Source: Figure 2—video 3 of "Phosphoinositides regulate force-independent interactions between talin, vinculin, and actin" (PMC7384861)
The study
The authors purify full-length human talin2 and vinculin, two focal adhesion proteins, and mix them with actin and synthetic membranes, without cells or applied force, to study how the three proteins interact and how this is regulated.

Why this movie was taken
It is one of several time-lapses of actin polymerising in the presence of both proteins, on glass and without membrane. The mix holds 0.6 µM rabbit skeletal muscle actin, 1 µM talin2 (Tn2) and 1 µM Vn2A, a vinculin mutant (N773A,E775A) with a weakened head-tail autoinhibitory interaction. Single-channel TIRF microscopy, which shows only what lies close to the coverslip. The signal is actin (10% labelled with ATTO488, per the caption); talin2 and vinculin are unlabelled and not seen. A small fraction of the actin (0.5%) is biotinylated, on a coverslip carrying biotin and treated with NeutrAvidin; the buffer contains methylcellulose. One panel. Images every 15 s; printed clock 0 to 690 s. Scale bar 5 µm.

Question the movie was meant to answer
How do the number, length, brightness and arrangement of actin filaments change over time when talin2 and Vn2A are both present?

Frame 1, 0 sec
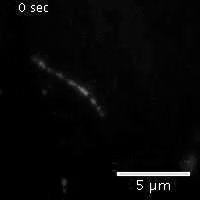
The system is a minimal adhesion–cytoskeleton module built from purified proteins: actin monomers assembling into filaments alongside talin2 and the vinculin mutant Vn2A. In cells, talin links integrins to actin, and vinculin reinforces that link by binding talin's rod through its head and actin through its tail. Both proteins are usually autoinhibited, and stretching the talin rod is known to expose vinculin-binding sites. Vn2A's weakened head-tail clasp should let it engage talin without force, freeing its tail for actin. The movie therefore tests whether the pair alters filament formation and growth, or crosslinks filaments into bundles, which should appear brighter and thicker than single filaments.

At clock zero, actin assembly is sparse. One gently curved filament, about 6 µm long, lies near the coverslip, with only a few short or blurred actin-containing spots elsewhere. At 0.6 µM actin, known barbed-end rates predict roughly 1 µm per minute, so this filament probably began growing before the clock started, or joined end to end from shorter pieces. Its beaded signal fits random incorporation of 10% labelled actin, perhaps with segments fluctuating out of the TIRF field. Its dimness suggests a single filament or very few, but one frame cannot exclude a thin bundle, and bound talin2 or Vn2A would be invisible.

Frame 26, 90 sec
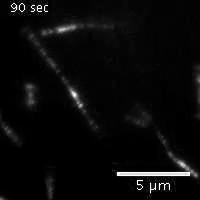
Actin is now both elongating and arriving at the coverslip. The first filament lengthens from about 6 to 8.5 µm, mostly at one end but apparently also slightly at the other. That total, about 1.6 µm per minute, exceeds what I expected for one barbed end. A second filament appears within one 15 s interval already about 4 µm long, so it was captured from solution rather than nucleated here.

Several filaments carry a bright stretch with dimmer actin tails. In the first, it brightens early and stays bright as the filament bends and straightens, which argues against passing focus changes. Probably two filaments overlap there, which would revise the earlier single-filament reading. Oppositely oriented partners could explain growth at both ends, although polarity is not visible.

The bright stretch of the first filament hardly moves while its long arm swings, suggesting a biotin tether nearby. Talin2 and Vn2A could crosslink the overlaps, but methylcellulose crowding or uneven labelling could contribute.

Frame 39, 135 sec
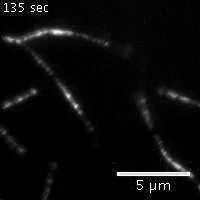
Filaments are now beginning to associate, as well as elongate. The first filament's free arm sweeps toward the second filament while its bright part stays anchored, and by 135 s the two meet in a Y. The stem of the Y is about 1.6 µm long, matching the part of the first filament's arm that lies beyond the fork. It appears to lie alongside the second filament's end, which at 120 s was still swinging as a blurred fan. The stem carries more than twice the actin signal of the first filament's arm, so side-by-side contact has probably already begun, at a wide fork of about 70°. This mix contains no Arp2/3 complex, so the Y is contact, not branching. Talin2–Vn2A could hold it, but one time point cannot separate a bond from crowding.

The first filament's bright stretch also lengthens by roughly 1 µm, as expected if the partner filament grows along it, which supports overlap over uneven labelling. A short filament to the left pivots freely, probably held at one point at most. It grows from about 1.6 to at least 2.4 µm, but one end now leaves the field, so its rate cannot be read.

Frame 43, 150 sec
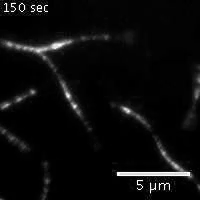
The two touching filaments are zippering together, so the Y now looks like adhesive contact rather than a chance crossing. Their fork moves about 1.4 µm along the second filament in 15 s, roughly doubling the shared stem. That is too fast for polymerisation, so existing actin must be aligning side by side. Both filaments bend into the fork, and the second filament's bright stretch shifts nearly 1 µm toward the first, whose own bright part barely moves, as expected of a tethered anchor.

Each new lateral contact probably brings the next segments within reach, letting thermal motion advance the fork without a motor. Vinculin tails, freed in Vn2A and linked through talin2, could supply the crosslinks. Methylcellulose depletion forces can also zipper filaments, and this movie alone cannot separate the two.

Elsewhere, a filament's upper arm swings about 1.5 µm while its lower curve stays fixed; its brightening probably reflects settling into the TIRF field, not new bundling.

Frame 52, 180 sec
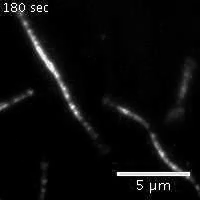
The two filaments finish zippering, turning the Y into one nearly straight bundle about 11 µm long within view. The fork advances only about 0.7 µm during the first 15 s, while the second filament's arm swings toward the first; by 180 s no separate arm remains. The shared stem swings through a wide arc, so that side is probably untethered, whereas the first filament's bright part stays put and acts as the pivot.

Actin is brightest where the second filament's bright stretch now lies against the first, suggesting three or more filaments in cross-section through realignment rather than new assembly. Closing the fork relieves bending and adds lateral contacts. Talin2–Vn2A crosslinks could lock these in, but methylcellulose depletion remains possible.

A nearby S-shaped filament keeps its bends, probably held at several points, and extends about 0.7 µm at its upper end, consistent with growth. One lower filament vanishes, more likely leaving the TIRF field than depolymerising.

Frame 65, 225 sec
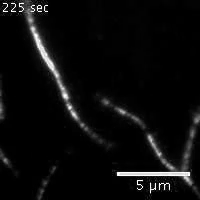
The bundle now holds together while its thinner end stays flexible. No fork reopens in 45 s, although the dim lower tail swings out and curves from 210 s onward. The bright stretch barely moves, as expected if tethers and several stacked filaments make it stiffer; fewer filaments in the tail would bend more easily. That bright stretch becomes more continuous and slightly longer at its upper side, probably from tighter alignment or growth of a partner filament.

A mobile filament beside the S-shaped one swings through a wide arc, its end passing near the S's waist at 210 s without visibly staying there. By 225 s it appears to meet the S's lower arm in a new Y, where adjoining actin looks brighter. This resembles the start of the earlier zippering, but capture by talin2–Vn2A, methylcellulose depletion or simple crossing remain possible. The S keeps its bends, and its upper tip extends about 0.6 µm, near the expected barbed-end rate.

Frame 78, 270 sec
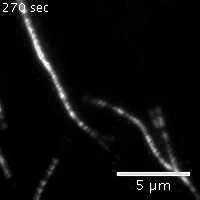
The new Y holds as a joint but does not zipper closed. The mobile filament's free arm swings about 40° toward the S-shaped filament by 240 s, then partly back, while the junction remains in place after an early shift of about 0.5 µm. This persistence weakens the simple-crossing reading, although a nearby biotin tether could also hold the pivot. Even when the arm lies almost parallel to its neighbour, lateral contact does not spread. The S's bends, probably held by tethers, may make further alignment too costly. The arm's fan-shaped, blurred tip fits rapid thermal motion of a free end. A talin2–Vn2A crosslink could form such a flexible joint, but methylcellulose depletion remains possible.

The S smooths its curve, and its upper end reaches nearly 1 µm farther, mostly after 255 s. That jump is too fast for growth alone, so actin probably also settled into the TIRF field.

The older bundle stays closed, with only its thin tail visibly flexing.

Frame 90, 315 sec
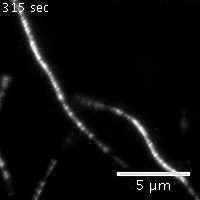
The stalled Y now appears to close, joining the mobile filament to the S-shaped one as a second bundle. The arm is still separate at 300 s, though closer to parallel than its widest swing, but by 315 s it is gone and actin along the S's middle and lower part is brighter. That brighter stretch, about 4–5 µm, roughly matches the lost arm's length, so lateral docking fits better than the arm leaving the TIRF field. A faint new patch beyond the S leaves slight doubt.

My suggestion that the S's bends made alignment too costly now looks wrong: the arm follows its curve. Thermal swings probably kept testing contact until enough held at once. Talin2–Vn2A crosslinks or methylcellulose depletion could stabilise it.

The older bundle stays closed. Its tail reaches about 1.5 µm farther by 285 s, too fast for growth, so existing actin probably settled near the coverslip. The S's free end gains roughly 0.7 µm in 45 s, close to the expected barbed-end rate.

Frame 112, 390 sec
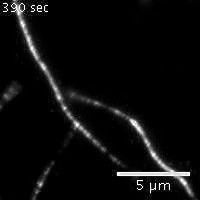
The actin is linking into a small network, while the two bundles stay closed. The lower filament's free end, faintly visible since 210 s, reaches the older bundle by 375 s, and a bright spot marks their contact, still there at 390 s. The end covers its last 1.8 µm or so at about 0.6 µm per minute, near the expected barbed-end rate, so growth probably carried it there while thermal swings blurred it. Talin2–Vn2A could crosslink the contact, but methylcellulose depletion or simple overlap remains possible; it has not zippered.

The second bundle's docked arm never reappears and the faint patch beside it disappears after 330 s, strengthening the docking reading. Its free arm swings over 1 µm and back, pivoting where the bright stretch begins, as expected of fewer filaments emerging from a stiffer or tethered bundle. The blurred tip comes close to the older bundle without visibly sticking, so proximity alone is not enough.

This arm gains roughly 0.6 µm in 75 s. The older bundle's tip now lies beside the scale bar, so its growth cannot be judged. Its bright upper stretch dims by about a quarter while its lower part brightens. Bleaching alone cannot explain that; a partner filament may be growing or docking along the lower part.

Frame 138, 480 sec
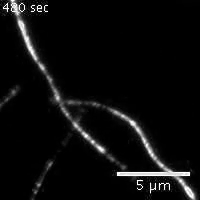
The free arm now links the two bundles, closing the network into a loop. Its tip sharpens against the older bundle by 405 s, and the joint stays in place through 480 s, so something probably restrains it; a trace of actin on the far side by 480 s hints that the arm crosses over. The joint does not zipper, although the filaments meet at about 60°, no steeper than the fork that closed by 180 s. Angle alone therefore does not explain it; having the arm's other end held in its bundle may make alignment costly in bending.

Inside the second bundle, the bright stretch advances about 1 µm along the arm, mostly after 420 s. It starts where the docked filament seemed to end, and its pace is close to the expected barbed-end rate, so that filament may itself be growing along the arm. The older bundle's lower part brightens over more than 1 µm between 405 and 420 s, too fast for growth, so existing actin probably docked or settled there.

The lower filament emerges past the older bundle by 420 s and lies roughly 1 µm beyond it by 480 s. Its end was therefore not captured: it crosses and continues to grow. Talin2–Vn2A or methylcellulose could stabilise these contacts.

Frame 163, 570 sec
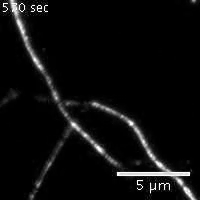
The network keeps its layout while its crossing filaments settle and grow. The arm linking the two bundles now emerges at least 1 µm past the older one, confirming that it crosses over; this gain over 90 s is near the expected barbed-end rate. The joint itself stays put and still does not zipper, although the arm dims near it by 570 s, more likely lifting in the TIRF field than breaking.

The lower strand becomes continuous up to the older bundle between 510 and 525 s, too quickly for growth, so it probably settled closer to the coverslip. Its end beyond the bundle stays dim and patchy, with traces of actin close to the linking arm. It probably slants away from the coverslip there rather than lying docked along the bundle.

The second bundle's bright stretch advances by at least another 0.8 µm along the arm. Its quickest step is between 495 and 510 s, when some existing actin may have settled, but the average since 405 s, about 0.6 µm per minute, fits a partner filament growing along the arm. The older bundle's lower part also brightens next to the scale bar, which hides whether its tip lengthens; a partner may be growing or docking alongside it. Talin2–Vn2A crosslinks or methylcellulose could hold these contacts.

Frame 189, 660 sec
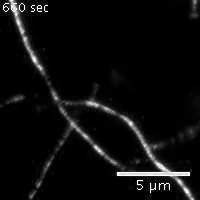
The network keeps its core layout while its filaments keep growing across one another. A faint strand emerges beyond the linking arm by 585 s. It continues the path of the lower filament, whose dim end had already reached the arm's near side, so that filament has most likely grown across the arm, as it earlier crossed the older bundle. The strand reaches about 1.3 µm past the arm by 630 s and 1.5 µm by 660 s, near the expected barbed-end rate. The second bundle's bright stretch also advances about 0.6 µm along the arm, as expected of a partner filament still growing there.

A mobile filament, blurred by motion, reaches the lower part of the second bundle by 645 s. By 660 s its far end has swung steeply while the near end stays within about 0.5 µm, as expected of a pivoting, one-point hold. Talin2–Vn2A, methylcellulose or a biotin tether could provide it; two time points cannot show that it lasts.

The linking arm becomes continuous again, confirming it had not broken, and its flickering end reaches about 2 µm past the older bundle by 645 s. Just above that joint the older bundle thins: its actin signal falls by more than half from 570 to 660 s, while the second bundle's lower part barely dims. Bleaching therefore does not explain it; a filament may have broken, slid away or lifted from the TIRF field.

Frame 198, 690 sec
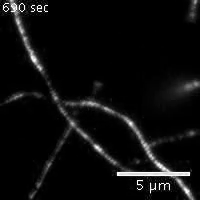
The network holds its core layout to the end of the movie, while peripheral filaments keep testing contacts. The newly captured filament's outer part swings from roughly 20° to nearly 40° from horizontal by 675 s and back below 20° by 690 s, yet its near end stays at the second bundle. Lasting about 45 s through these swings, the contact now looks like a flexible hold rather than a brief collision, though a biotin tether or methylcellulose could hold it as well as talin2–Vn2A.

To the left, a swinging filament meets the end of the linking arm that protrudes past the older bundle. A gap of roughly half a micrometre separates them at 660 s, a faint bridge appears at 675 s, and by 690 s they form one continuous curve. They may have overlapped or joined end to end; a single late frame cannot tell, nor show that the contact lasts. Another filament sharpens from a blur as it descends from solution, so material for new contacts is still arriving.

The thinned part of the older bundle is now about as dim as a single filament, yet the bundle still spans the gap, so one filament probably remains.

Overall, sparse filaments lengthened and joined into bundles and a loop, but this movie alone cannot assign the bonds to talin2–Vn2A.

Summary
Purified actin assembles alongside unlabelled talin2 and Vn2A, whose weakened head-tail clasp should free vinculin's tail to bind actin. At 0 s one filament dominates. By 150 s several more have grown or settled from solution. Free ends that could be followed extend at up to roughly 1 µm per minute; the lower filament's end keeps about 0.65 µm per minute from 210 to 690 s, growing across first the older bundle and then the linking arm. Larger jumps come from existing actin reaching the TIRF field.

Thermal swings bring filaments together. Two meet by 135 s, already aligned along a short stem, zipper at 150 s and form one bundle by 180 s. A second Y appears by 225 s, stalls, then apparently closes by 315 s. From 405 s an arm of the second bundle crosses the older one and stays there, closing a loop that lasts to 690 s. Late filaments still arrive: one makes a flexible contact with the second bundle from 645 s, and another meets the arm's protruding end by 690 s. Talin2–Vn2A crosslinks could hold these contacts, helped by methylcellulose crowding and anchored by biotin tethers.

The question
The movie answers partly. Filament number rises early (0 to 150 s), then docking merges some filaments while others arrive, so the visible count no longer tracks nucleation. Filaments lengthen from about 6 µm to assemblies over 11 µm that leave the field, through both growth and joining. Actin brightens where filaments overlap or dock (150, 180, 315 s), and a bright front creeps along the second bundle's arm (405 to 690 s), whereas one part of the older bundle thins to single-filament brightness by 690 s. The arrangement changes from isolated filaments to bundles and crossings (480, 690 s). In the authors' companion recording, the mix with wild-type vinculin shows roughly three times as many, shorter filament pieces at 690 s than the Vn2A mix. About 13% of its filament length is bright and thick, against 28% with Vn2A. If buffer and imaging match, freeing vinculin's tail favours bundling over many separate filaments, and methylcellulose alone does not explain the bundles. Wild-type also forms a few bundles, each condition is one field, and no actin-only or single-protein movie was available, so the separate roles remain open.

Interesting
1. Freedom to move may matter more than approach angle. The first fork zippered while open by about 60–70° (135–165 s), yet the crossing from 405 s, at about 60°, never did; its arm was held in another bundle. Talin-activated vinculin is also reported to zipper filaments at angles over 60° [PMC7682986]. With few events and unseen tethers I am only moderately sure. Scoring many contacts with and without biotin would test it.

2. Bundling may need a slow initiating step. The second Y waited about 75–90 s, then closed within 15 s, perhaps until enough crosslinks engaged together. My confidence is low: this is one event, and a tether release would look similar. Labelled Vn2A, faster imaging and a Vn2A titration would help.

3. Elongation continues despite both proteins. The lower filament's end grows near the expected barbed-end rate for eight minutes. Activated talin–vinculin mutants can nucleate, cap and then release filaments [PMC11532549], whereas zippering by talin-activated vinculin was reported to leave filament dynamics unaffected [PMC7682986]. Strong, general capping seems unlikely here, but partial capping remains possible. Polarity-marked seeds, compared with and without Vn2A, would test it.

